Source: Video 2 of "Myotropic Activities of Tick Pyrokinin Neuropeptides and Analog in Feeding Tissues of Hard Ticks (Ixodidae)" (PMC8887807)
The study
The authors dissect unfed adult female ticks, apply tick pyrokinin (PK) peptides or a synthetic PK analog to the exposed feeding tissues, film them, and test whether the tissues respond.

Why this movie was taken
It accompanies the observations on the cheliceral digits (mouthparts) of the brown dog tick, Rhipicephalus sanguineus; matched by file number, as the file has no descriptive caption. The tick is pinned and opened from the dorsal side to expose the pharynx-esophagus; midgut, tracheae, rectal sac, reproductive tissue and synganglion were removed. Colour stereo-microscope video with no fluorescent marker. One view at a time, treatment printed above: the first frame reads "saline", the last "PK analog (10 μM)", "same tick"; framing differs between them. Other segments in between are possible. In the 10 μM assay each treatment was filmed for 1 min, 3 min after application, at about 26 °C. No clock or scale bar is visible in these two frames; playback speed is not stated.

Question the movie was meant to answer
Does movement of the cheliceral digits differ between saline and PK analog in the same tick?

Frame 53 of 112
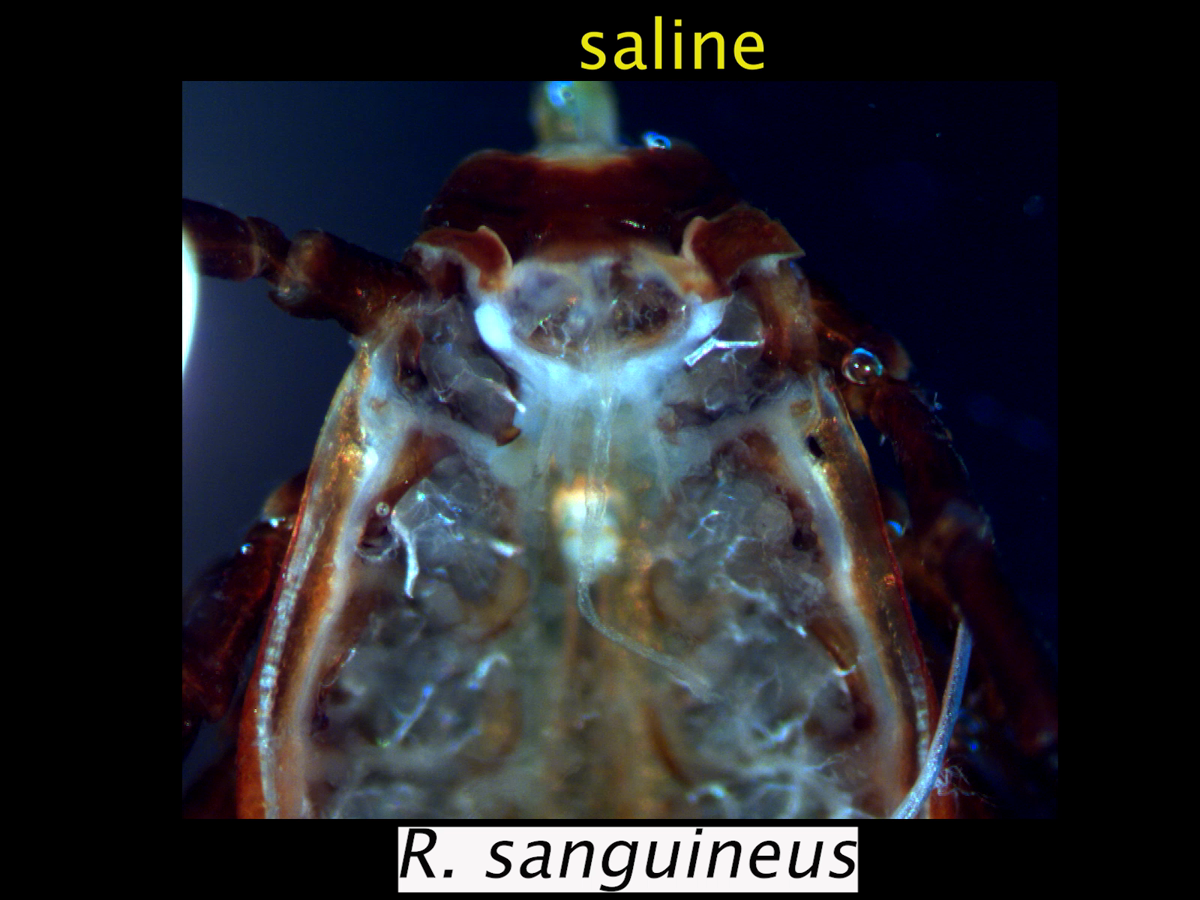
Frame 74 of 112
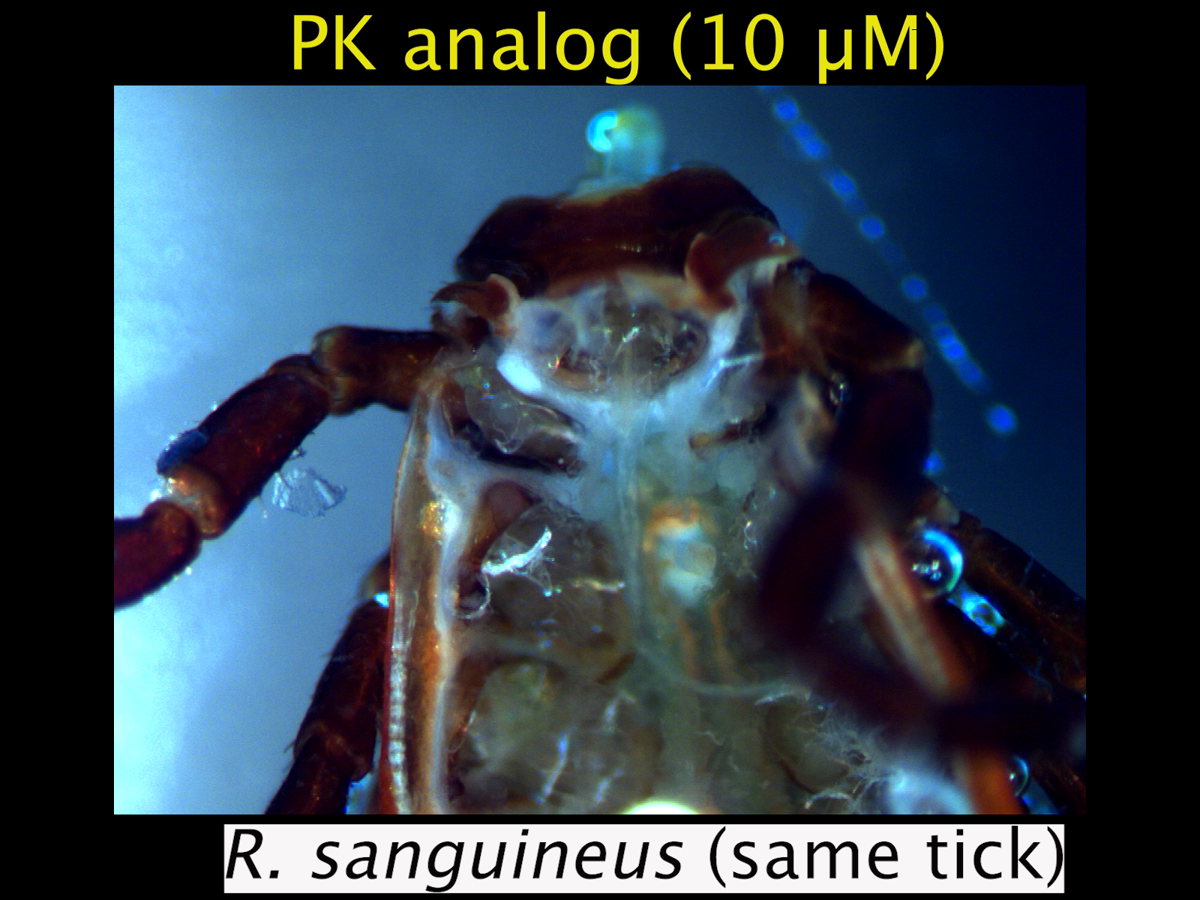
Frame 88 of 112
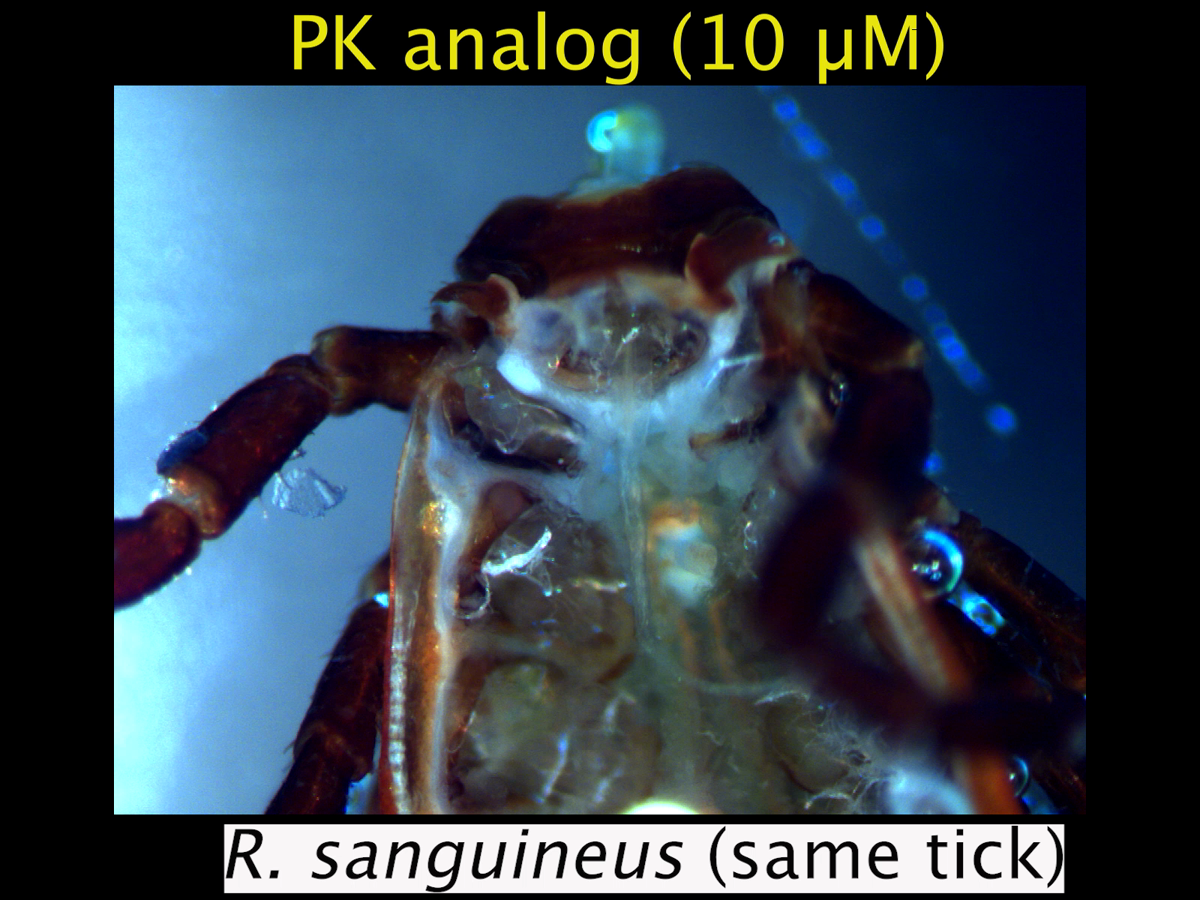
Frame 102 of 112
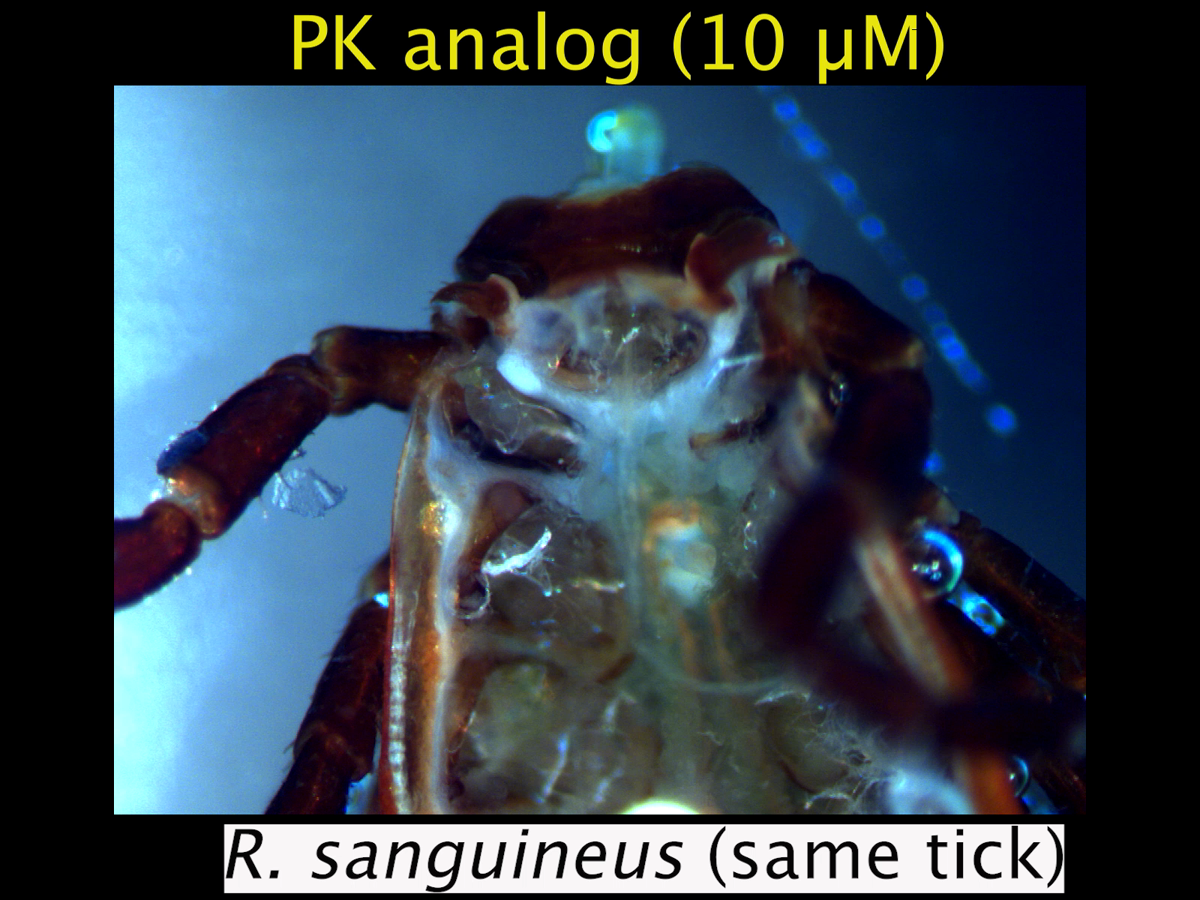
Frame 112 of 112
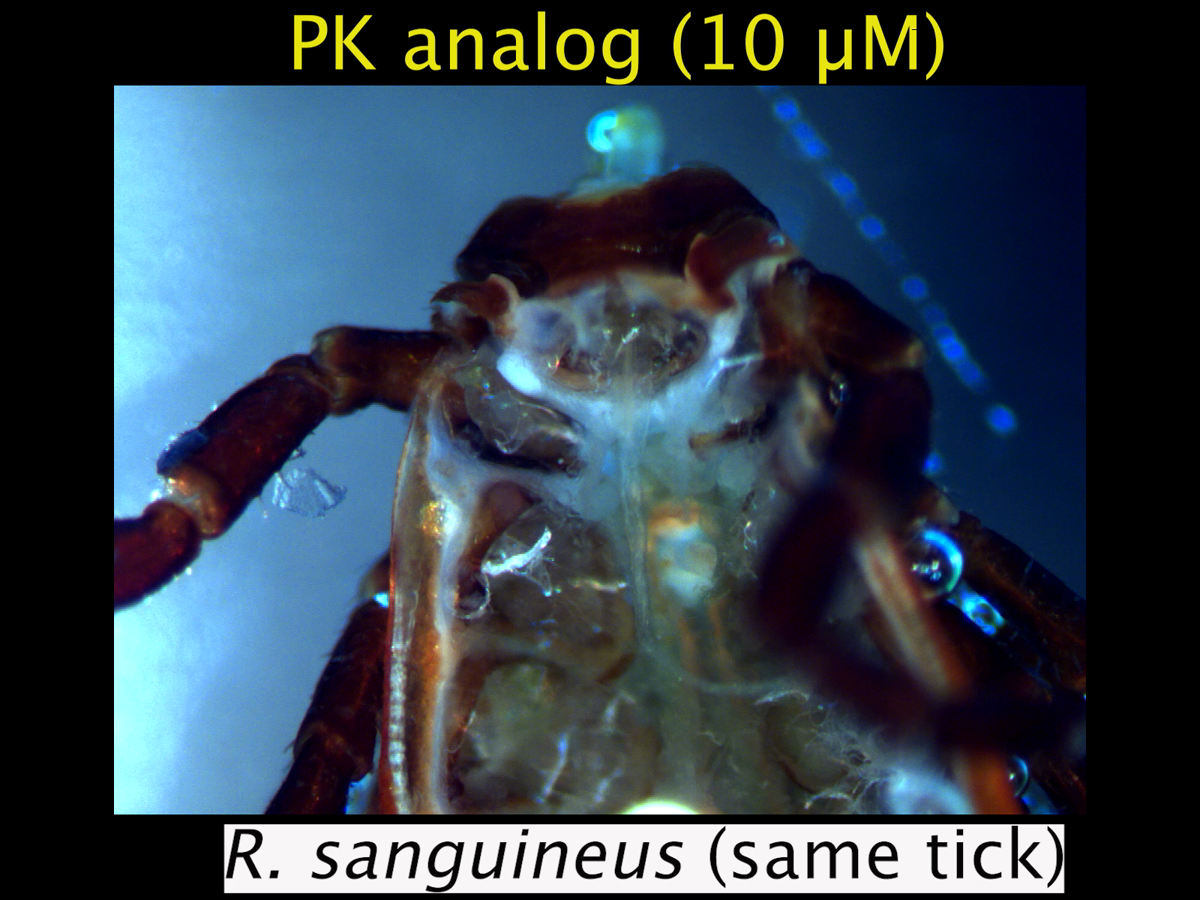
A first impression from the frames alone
The esophagus pulses repeatedly in PK analog with the synganglion removed, after a quiet saline segment. Seen: in saline (frames 1-53) the tube makes only one slow sway of less than a tenth of its width. In the analog it starts deflected, then jerks at about frames 81, 86, 92, 97, 102 and 110, fast out and slower back, while tracheal stubs, body wall and the whitish body stay still. Known: the dissection removes the synganglion, so central motor patterns should be absent. Inference: the feeding tract keeps a peripheral rhythm generator (muscle, surviving nerve endings or peripheral neurons) that the analog starts or brings to threshold. This is one tick with saline first and no washout, so time after dissection or mechanical disturbance could also have started it.

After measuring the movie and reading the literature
Tick gullet pulses more with pyrokinin analog
In one dissected tick the gullet made no clear twitch in a short saline clip and six in a pyrokinin analog clip, which illustrates an effect the source paper already reports and counts.

Tests that would settle cause and mechanism (saline after the analog, random order, nerve block, calcium-free saline, histology) could not be run on these movies.

In this brown dog tick the tube behind the mouthparts is the esophagus, as Figure 2A outlines in visibly the same field. The lower tube makes 0 pulses of one pixel or more in 53 saline frames and 6 in 38 analog frames, at frames 81, 86, 92, 97, 102 and 110. They reach 4 to 8 pixels while body wall, trachea and the white midline body stay within 0.3 pixel. Artificial one-pixel jerks placed in the saline clip are recovered, and magnification is about equal. The observation is confirmed for one tick. The return is not always slower: the last pulse is over in a frame.

The interpretation is only partly right. The analog did not start a rhythm from nothing: the authors report about 50 contractions per minute in saline after synganglion removal, unchanged by scrambled peptide, and about 100 with native peptide or analog in 6-7 ticks each, with a dose response. In Video_1, one Ixodes tick, the esophagus pulses in saline. Peaks over one pixel go from 3 in 51 frames to 7 in 61, but at a lower threshold only from 6 to 9, and sub-regions disagree about size. So that movie supports larger pulses in the whole-tube trace and gives weak support for a higher rate.

The quiet saline clip here is most likely a slow tick sampled briefly. Contractions may also have been hidden because the tube then lay across the white body, and in the analog clip beside it; both are inference. The scrambled control and rinses answer part of the handling worry, but fixed order and no reversal remain.

The finding is the paper's own. Its supplement lists a video of R. sanguineus pharynx-esophagus contractions in 10 uM PK-PEG8. This file, though numbered 2, fits that entry; file 3 is the cheliceral film, and the digits here do not follow the pulses. The authors also note the missing synganglion and judge neuronal stimulation unlikely.

Whether muscle or surviving nerve makes the beat is untested. The nearest other case opened, isolated mosquito hindgut, contracts without the nervous system, yet pyrokinins there had no clear effect on female rectum and inhibited ileum, so the response is not general. Five searches found no tick esophagus study that tests it, which is thin evidence. As a scan result this is ordinary and already reported.

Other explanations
1. Time after dissection, warming or disturbance started the pulses. Against: the scrambled peptide, given before the analog and followed by five rinses, did not raise the rate, and the effect is graded with dose. For: fixed order, ascending doses, no reversal. About 0.1 as the main cause.
2. Changed posture: the tube lies freer after rinsing and swings more for the same contraction. For: its position differs; this could also hide saline contractions in this clip. Against: the authors count contractions, not swing, and find a doubling. About 0.4 as a contributor to size in this movie, 0.05 as the whole effect.
3. Camera, stage or fluid motion. Against: static structures stay within 0.3 px in the analog clip. Below 0.01.
4. Residual synganglion tissue or cut central axons set the rhythm, whatever the drug effect. Not testable here; Methods state removal. About 0.1. It overlaps the best explanation rather than replacing it. Receptor transcript is also present in the synganglion, 1.7-fold, below the capitulum pool (Figure 4).

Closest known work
Nearest: PMC8887807 (opened), the source. Same tissue, drug, preparation and result, with counts, scrambled control and doses. What is left as new: nothing in the observation beyond pixel tracking of one clip; muscle versus nerve stays open there too.
PMC9272880 (passages opened): receptor silencing in R. microplus, calls the source the first report of pyrokinin myotropic activity in ticks; whole animals, no contraction assay.
PMC11091117 (passages opened): kinin triggers peristalsis in R. sanguineus midgut removed from the tick; other peptide, other organ.
PMC7255104 (passages opened): mosquito hindgut contracts spontaneously when isolated, and those contractions are called myogenic; there one pyrokinin had no clear effect on female rectum and another inhibited ileum, so the direction differs from the tick esophagus.
PMC3841069 (search abstract only): channel blockers slow blowfly crop contractions, the type of test missing here.

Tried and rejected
- Digit movement: the digit region stays at 0.92-1.15 of its median deviation in the analog clip and does not follow the pulses.
- Travelling wave: the tail's vertical shift reverses one frame after most peaks; too few frames per pulse to tell a wave from rebound.
- Rate per minute: frame rate unknown.
- Camera shake: rejected. Magnification change: rejected as an explanation.
- 'More frequent' in Video_1, stated in my first draft without a count: it holds at 1 px (3 of 51 against 7 of 61 frames) but is small at 0.3 px (6 of 51 against 9 of 61), so it was narrowed.
- First tracking script failed on a library argument and was replaced.

